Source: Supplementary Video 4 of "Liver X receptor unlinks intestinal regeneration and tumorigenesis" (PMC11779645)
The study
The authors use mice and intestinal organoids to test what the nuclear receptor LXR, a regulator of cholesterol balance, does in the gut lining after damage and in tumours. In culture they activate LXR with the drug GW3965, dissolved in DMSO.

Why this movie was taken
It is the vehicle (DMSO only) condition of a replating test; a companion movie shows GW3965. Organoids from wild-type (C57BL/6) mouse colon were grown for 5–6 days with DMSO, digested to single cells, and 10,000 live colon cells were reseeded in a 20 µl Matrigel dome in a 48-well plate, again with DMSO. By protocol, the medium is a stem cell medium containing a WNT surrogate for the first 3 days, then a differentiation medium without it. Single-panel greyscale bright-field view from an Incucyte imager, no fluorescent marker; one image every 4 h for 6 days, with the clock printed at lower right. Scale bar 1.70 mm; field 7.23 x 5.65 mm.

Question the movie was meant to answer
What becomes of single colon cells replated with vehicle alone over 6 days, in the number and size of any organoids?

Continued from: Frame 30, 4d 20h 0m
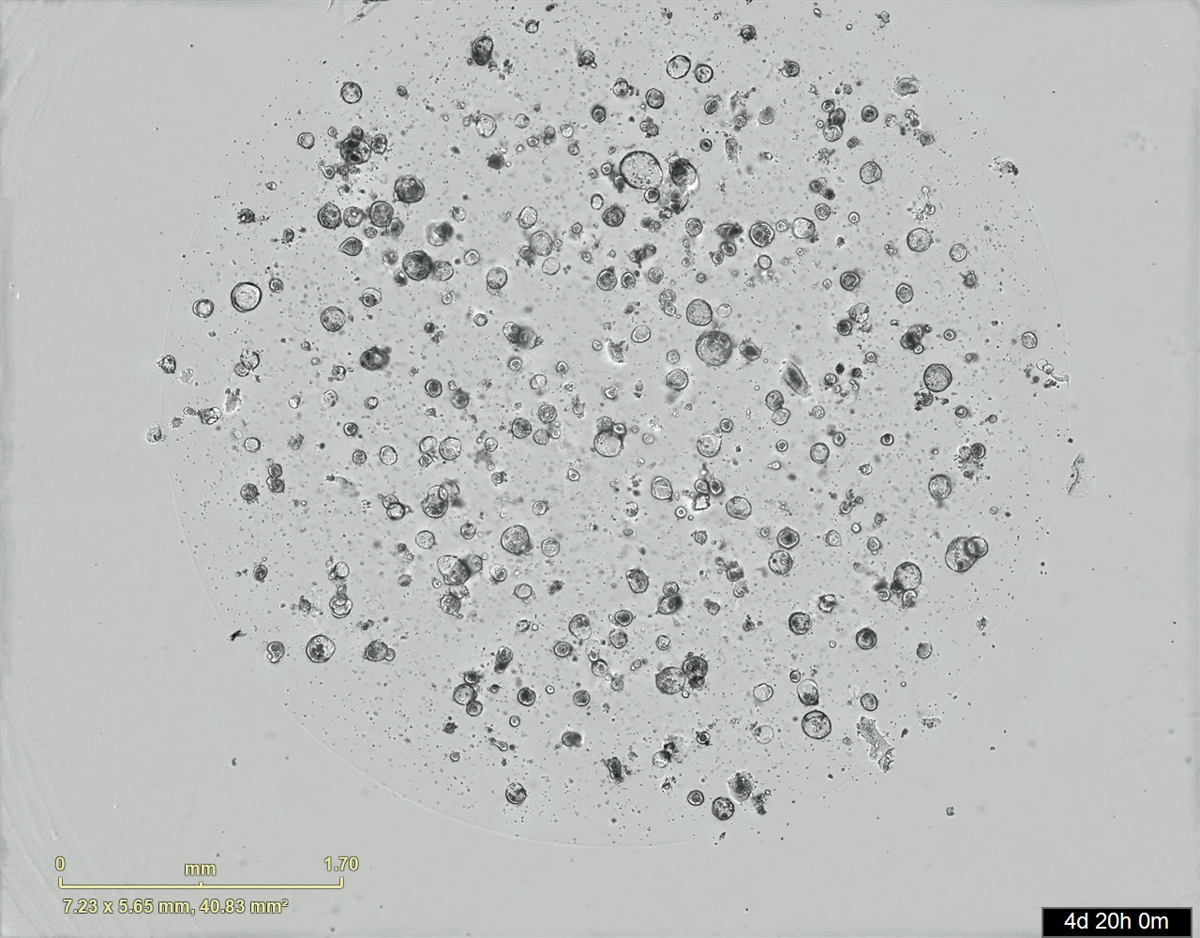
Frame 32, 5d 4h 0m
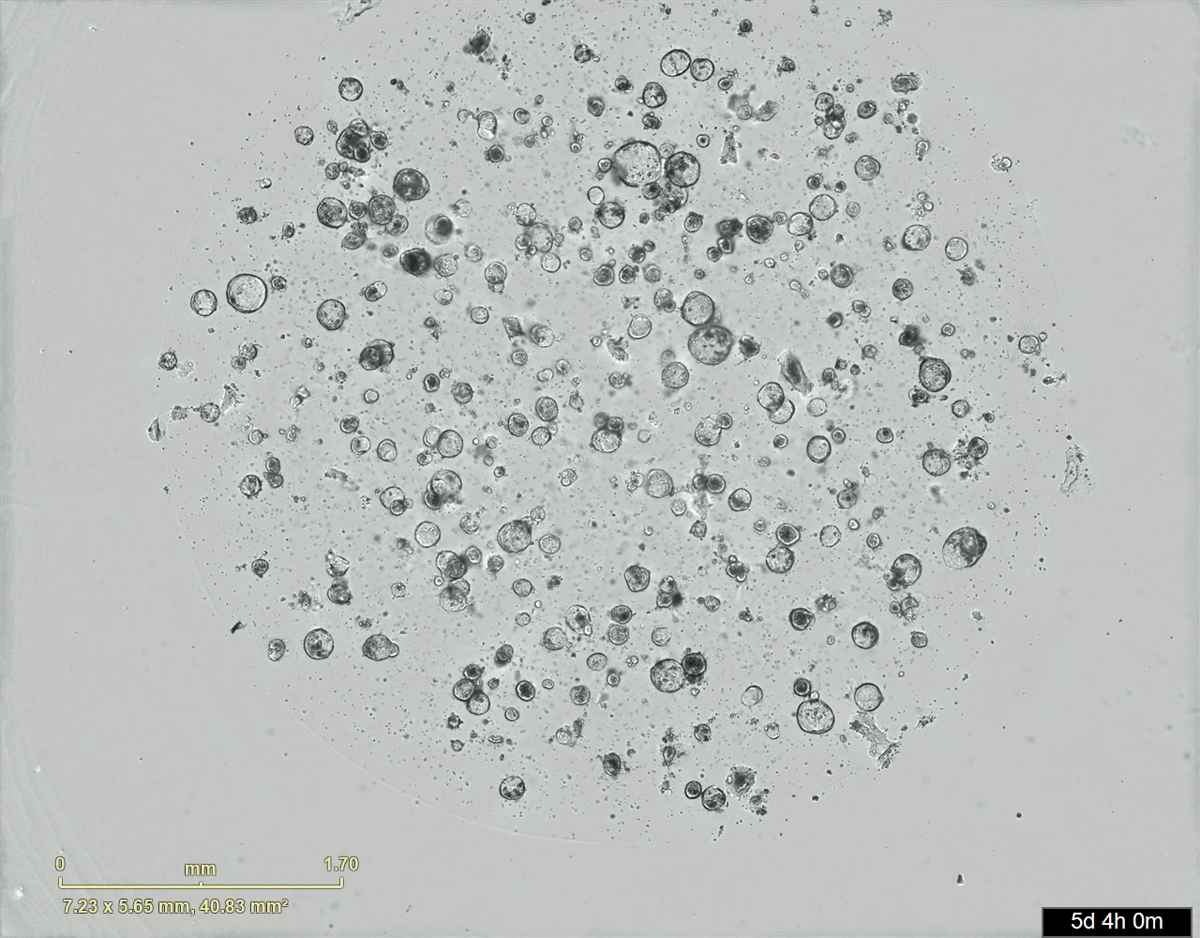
The colon organoids keep inflating, and one that had collapsed completely recovers. The neighbour of the largest cyst, dark and shrunken at 4d 20h, is already back to about 200 µm across by 5d 0h, and is a clear-rimmed sphere slightly larger still by 5d 4h. Roughly doubling its volume within 4 h is too fast for division, so its epithelium probably resealed and secreted fluid back into the lumen, as the smaller cyst left of and below the centre seemed to do on day 3. Pancreas-derived organoids likewise inflate, suddenly collapse and expand again, which modelling attributes to lumen pressure rupturing the wall (PMC7903752).

Growth elsewhere is steadier: a cyst near the dome's left edge swells from about 190 to 240 µm, and several mid-sized ones also enlarge. Dark patches now lie inside many otherwise round, intact cysts; shed cells retained in the lumen, a folded or thicker wall, or a second organoid lying above or below could each produce them. One organoid upper-left of centre becomes darker and more compact instead. Number still shows no clear rise, and many specks remain unchanged.

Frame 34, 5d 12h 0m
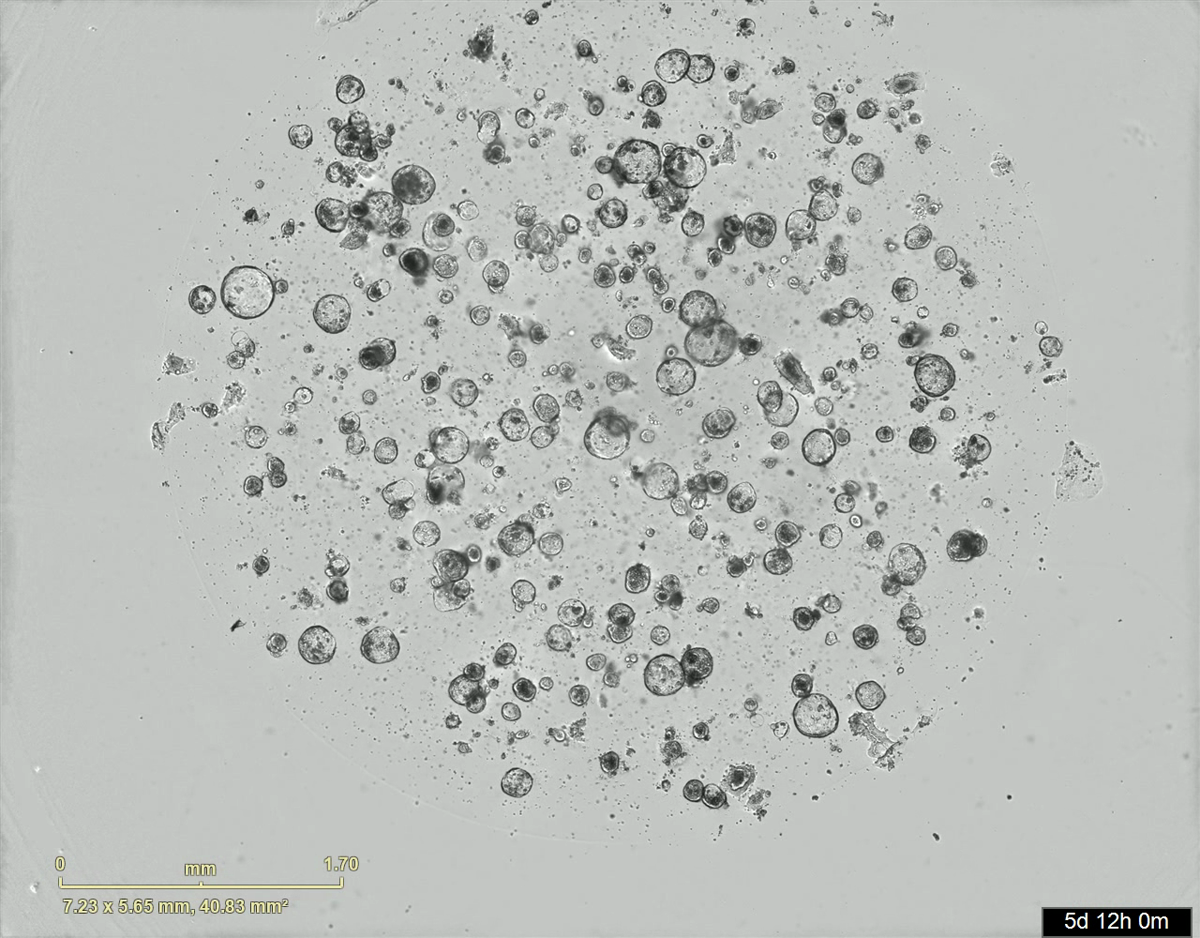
Most colon organoids are still growing, but individual ones now swing visibly between inflation and deflation. The largest cyst above the dome's centre shrinks from about 290 to 230 µm by 5d 8h, then is back near 280 µm by 5d 12h, while its neighbour, which had already refilled, continues to about 250 µm. This further example strengthens the reading that the epithelium leaks, reseals and pumps fluid back. A cyst near the lower right edge also collapses by 5d 8h but is still dark and small 4 h later, so recovery is not assured.

Others expand throughout: the left-edge cyst reaches about 320 µm with a pale, thin-looking wall, and one near the centre grows from about 175 to 275 µm. That is roughly 2.5 times the wall area in 8 h, so its cells are probably stretching or unfolding more than dividing. Size therefore reports secretion and barrier integrity as well as cell number, and cannot by itself measure stem-cell activity. The number of organoids still shows no clear rise.

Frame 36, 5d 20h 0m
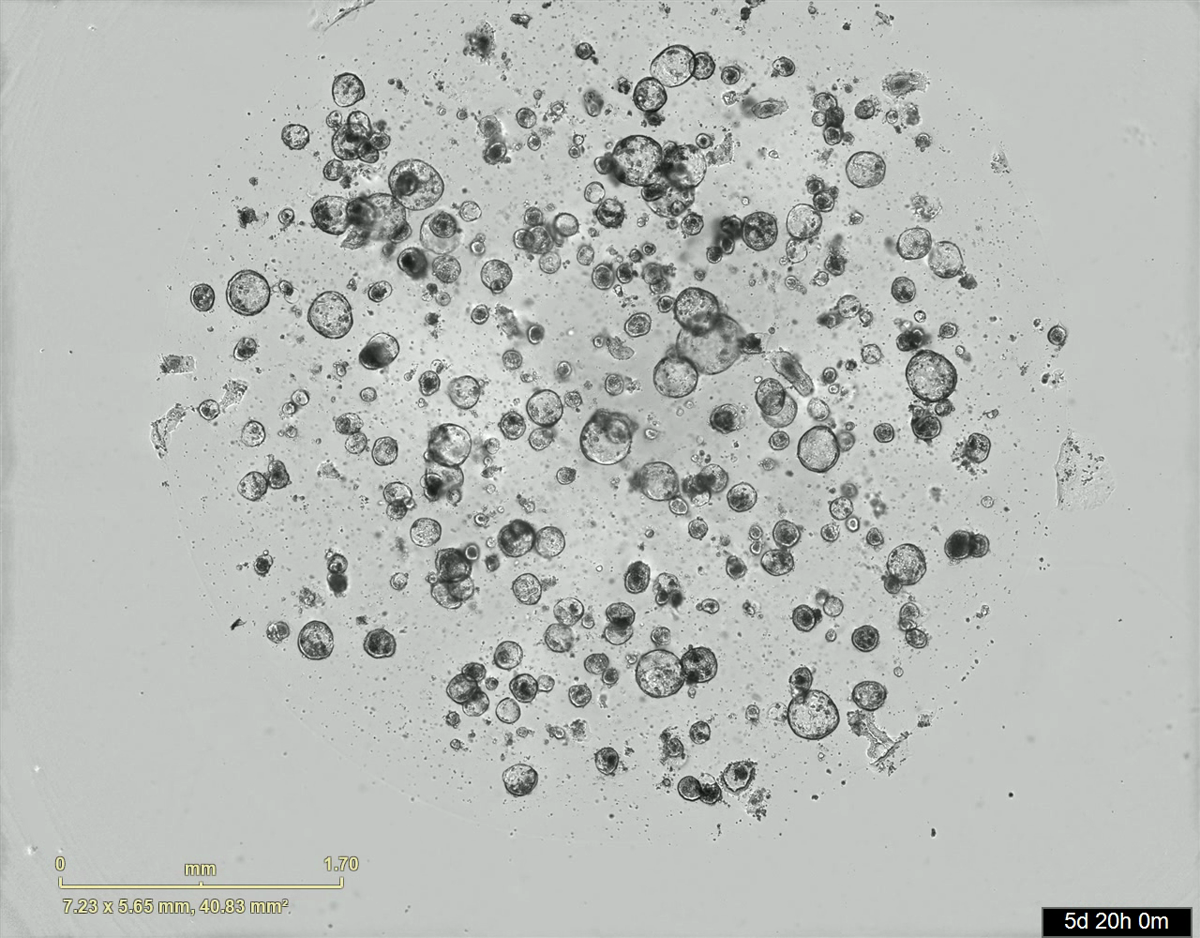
The colon organoids continue to fill and empty out of step with one another, while the number of cysts shows no clear rise. The left-edge cyst holds near 320 µm until 5d 16h, then shrinks to about 265 µm by 5d 20h, staying round while its wall darkens. This is probably a partial leak that lets stretched cells recoil and thicken. The cyst near the dome's centre dips from about 275 to 245 µm, then reaches about 310 µm within 4 h, so even the fastest-expanding cysts lose volume at times.

Others show net filling: one right of centre swells from about 320 to 390 µm, and the upper-left one from about 255 to 330 µm. In the latter, diffuse darkness resolves into a compact, rounded clump within a clearer interior. Shed cells retained in the lumen could condense this way, but the clump has a rim of its own, so a second organoid overlapping it is at least as likely. Late in the differentiation phase, many epithelia evidently still secrete and reseal, but this does not show that their stem cells persist.

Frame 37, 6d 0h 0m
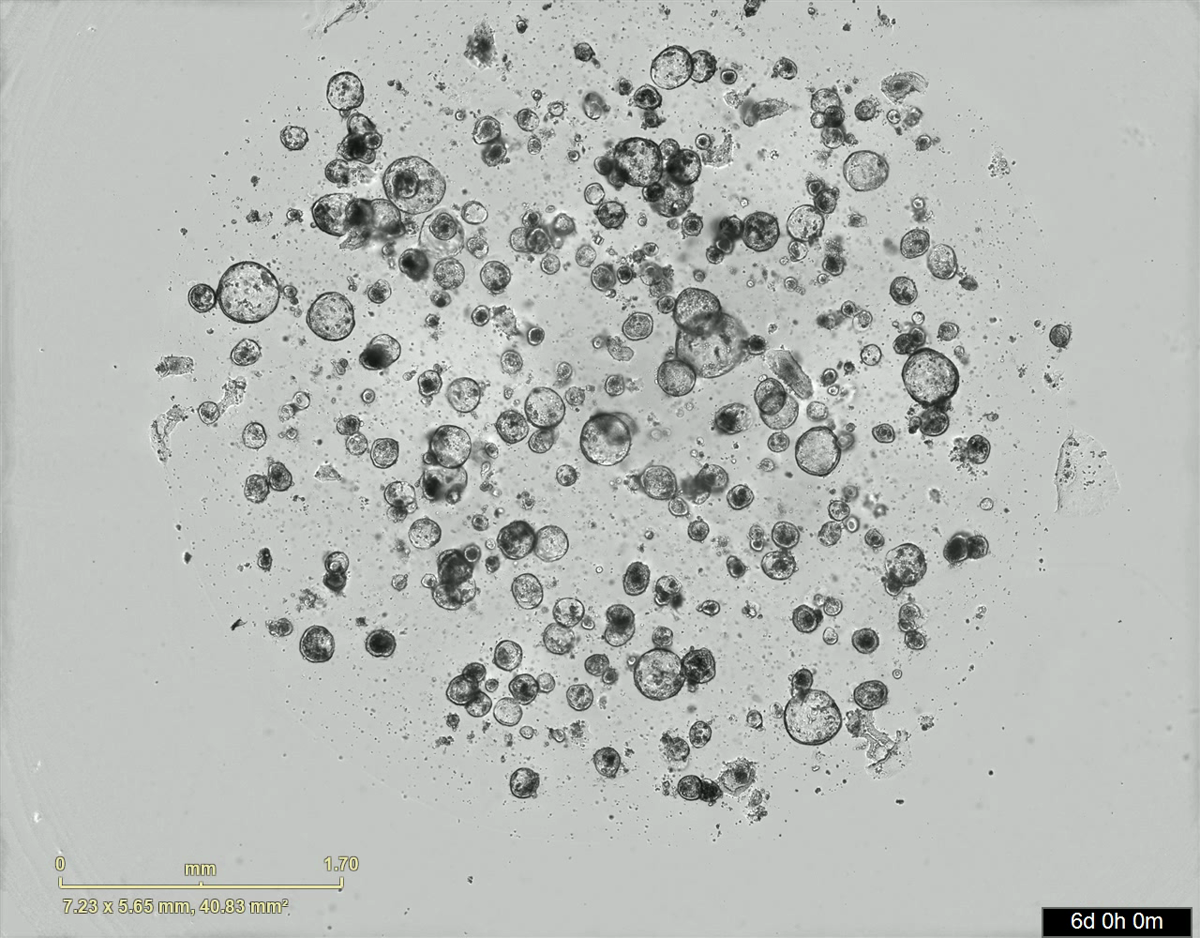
The colon organoids end the six days still filling and leaking out of step. The left-edge cyst refills from about 265 to 370 µm in 4 h, and its wall clears. That is nearly double the wall area, so restored secretion and stretching explain it better than division. Cysts near the lower right edge (about 300 to 345 µm) and upper-left of centre (330 to 365 µm) also expand, while the neighbour of the formerly largest cyst above centre shrinks to roughly 210 µm and darkens, as do a few smaller ones. About fifteen organoids are no longer cysts but flat, jagged patches; the one on the right edge is now a thin sheet about 500 µm long that extends beyond the gel, probably epithelium spreading on plastic.

Overall, vehicle-treated cells retained real but limited founding capacity. Some 250–300 organoids can still be told apart, about 3% of 10,000 cells. Roughly four hundred small bodies were visible around 3d 8h, before swelling neighbours overlapped them and some collapsed or flattened, so founding itself may have been nearer 4%; possible undigested clumps keep this approximate. Most founded by about day 3 and then varied widely in size. The cysts remain mainly round, without obvious crypt-like buds, the usual form of mouse colon cultures without mesenchymal factors (PMC6013242). Only matched counts from the GW3965 movie can show whether LXR activation changes this founding, and stem-cell persistence would need markers or another replating.

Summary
Colon epithelial cells replated singly behaved as a mixed population in which a minority rebuilt epithelium. For about the first day almost all stayed specks. By 1d 16h dozens had become small hollow cysts, by 2d 12h some two to three hundred, and by 3d 8h roughly four hundred, mostly while the medium was due to contain the WNT surrogate. Founders probably divided, polarised and sealed junctions around a secreting lumen, though bright-field resolves none of these steps.

From about 3d the main gain was size. The largest cysts reached about 130 µm at 3d 8h, 190 µm at 4d 4h and 370–420 µm at 6d 0h, so expansion outlasted the scheduled WNT withdrawal. From 3d 8h several cysts deflated and refilled within 4–8 h, showing that volume depends on secretion and barrier integrity as well as cell number. Others did not recover, and from about 3d some near the dome edge flattened into spreading patches. Many organoids darkened or gained dark contents. Most remained round, without obvious crypt-like buds, and most seeded cells never visibly founded anything.

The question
With vehicle alone, a small minority of single colon cells form mostly round, cystic organoids. I estimate roughly four hundred small bodies around 3d 8h and 250–300 distinguishable organoids at 6d 0h, so about 3–4% of 10,000 seeded, ranging from about 40 µm to roughly 370 µm, with one overlapped organoid near 420 µm. The frames at 0d 0h, 1d 16h and 2d 12h show founding; 4d 4h to 6d 0h show mainly growth, with a falling visible number as organoids overlap, collapse or flatten.

The movie answers the descriptive question clearly but the numbers only partly: organoids overlap, the top of the dome lies outside the field, and some founders may be undigested clumps. One well cannot show variability or the LXR effect. Stem-cell identity and the fate of inactive specks are not answered.

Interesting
1. Cysts deflate and refill out of step. One left of and below the centre shrinks by 3d 8h and is round again by 3d 12h; one above the centre collapses by 4d 20h and regains about 200 µm by 5d 0h. From 3d 12h, about one in eight trackable cysts shrinks in any 4 h while the typical one grows by about 6% in diameter. This probably reflects leak, resealing and renewed secretion, like the size oscillations of pancreas-derived organoids (PMC7903752). Plate handling around 4d 20h may have triggered one collapse but caused no general deflation. I am fairly confident of the volume cycles, less of the mechanism. Imaging every few minutes with membrane and lumen dyes, with or without CFTR inhibition, would test it.

2. Some organoids change from cyst to sheet. One near the lower right edge opens into a jagged flat patch between 3d 0h and 3d 8h, and a small body on the right edge flattens from 2d 20h and becomes a thin sheet about 500 µm long, beyond the gel, by 6d 0h. Epithelium has probably attached to plastic and spread. I am confident of the flattening, moderately so that it is living epithelium, since other contaminating cells are possible. Confocal E-cadherin, YAP and EdU staining would help.

3. Dark clumps accumulate within otherwise round cysts, clearly by 6d 0h in the upper-left one. They could be shed cells retained in the lumen, but that clump has its own rounded rim, so an overlapping organoid is at least as likely; wall folds could also mimic it. Confidence is low to moderate. Optical sections with cleaved caspase-3, mucin and differentiation markers would distinguish these.

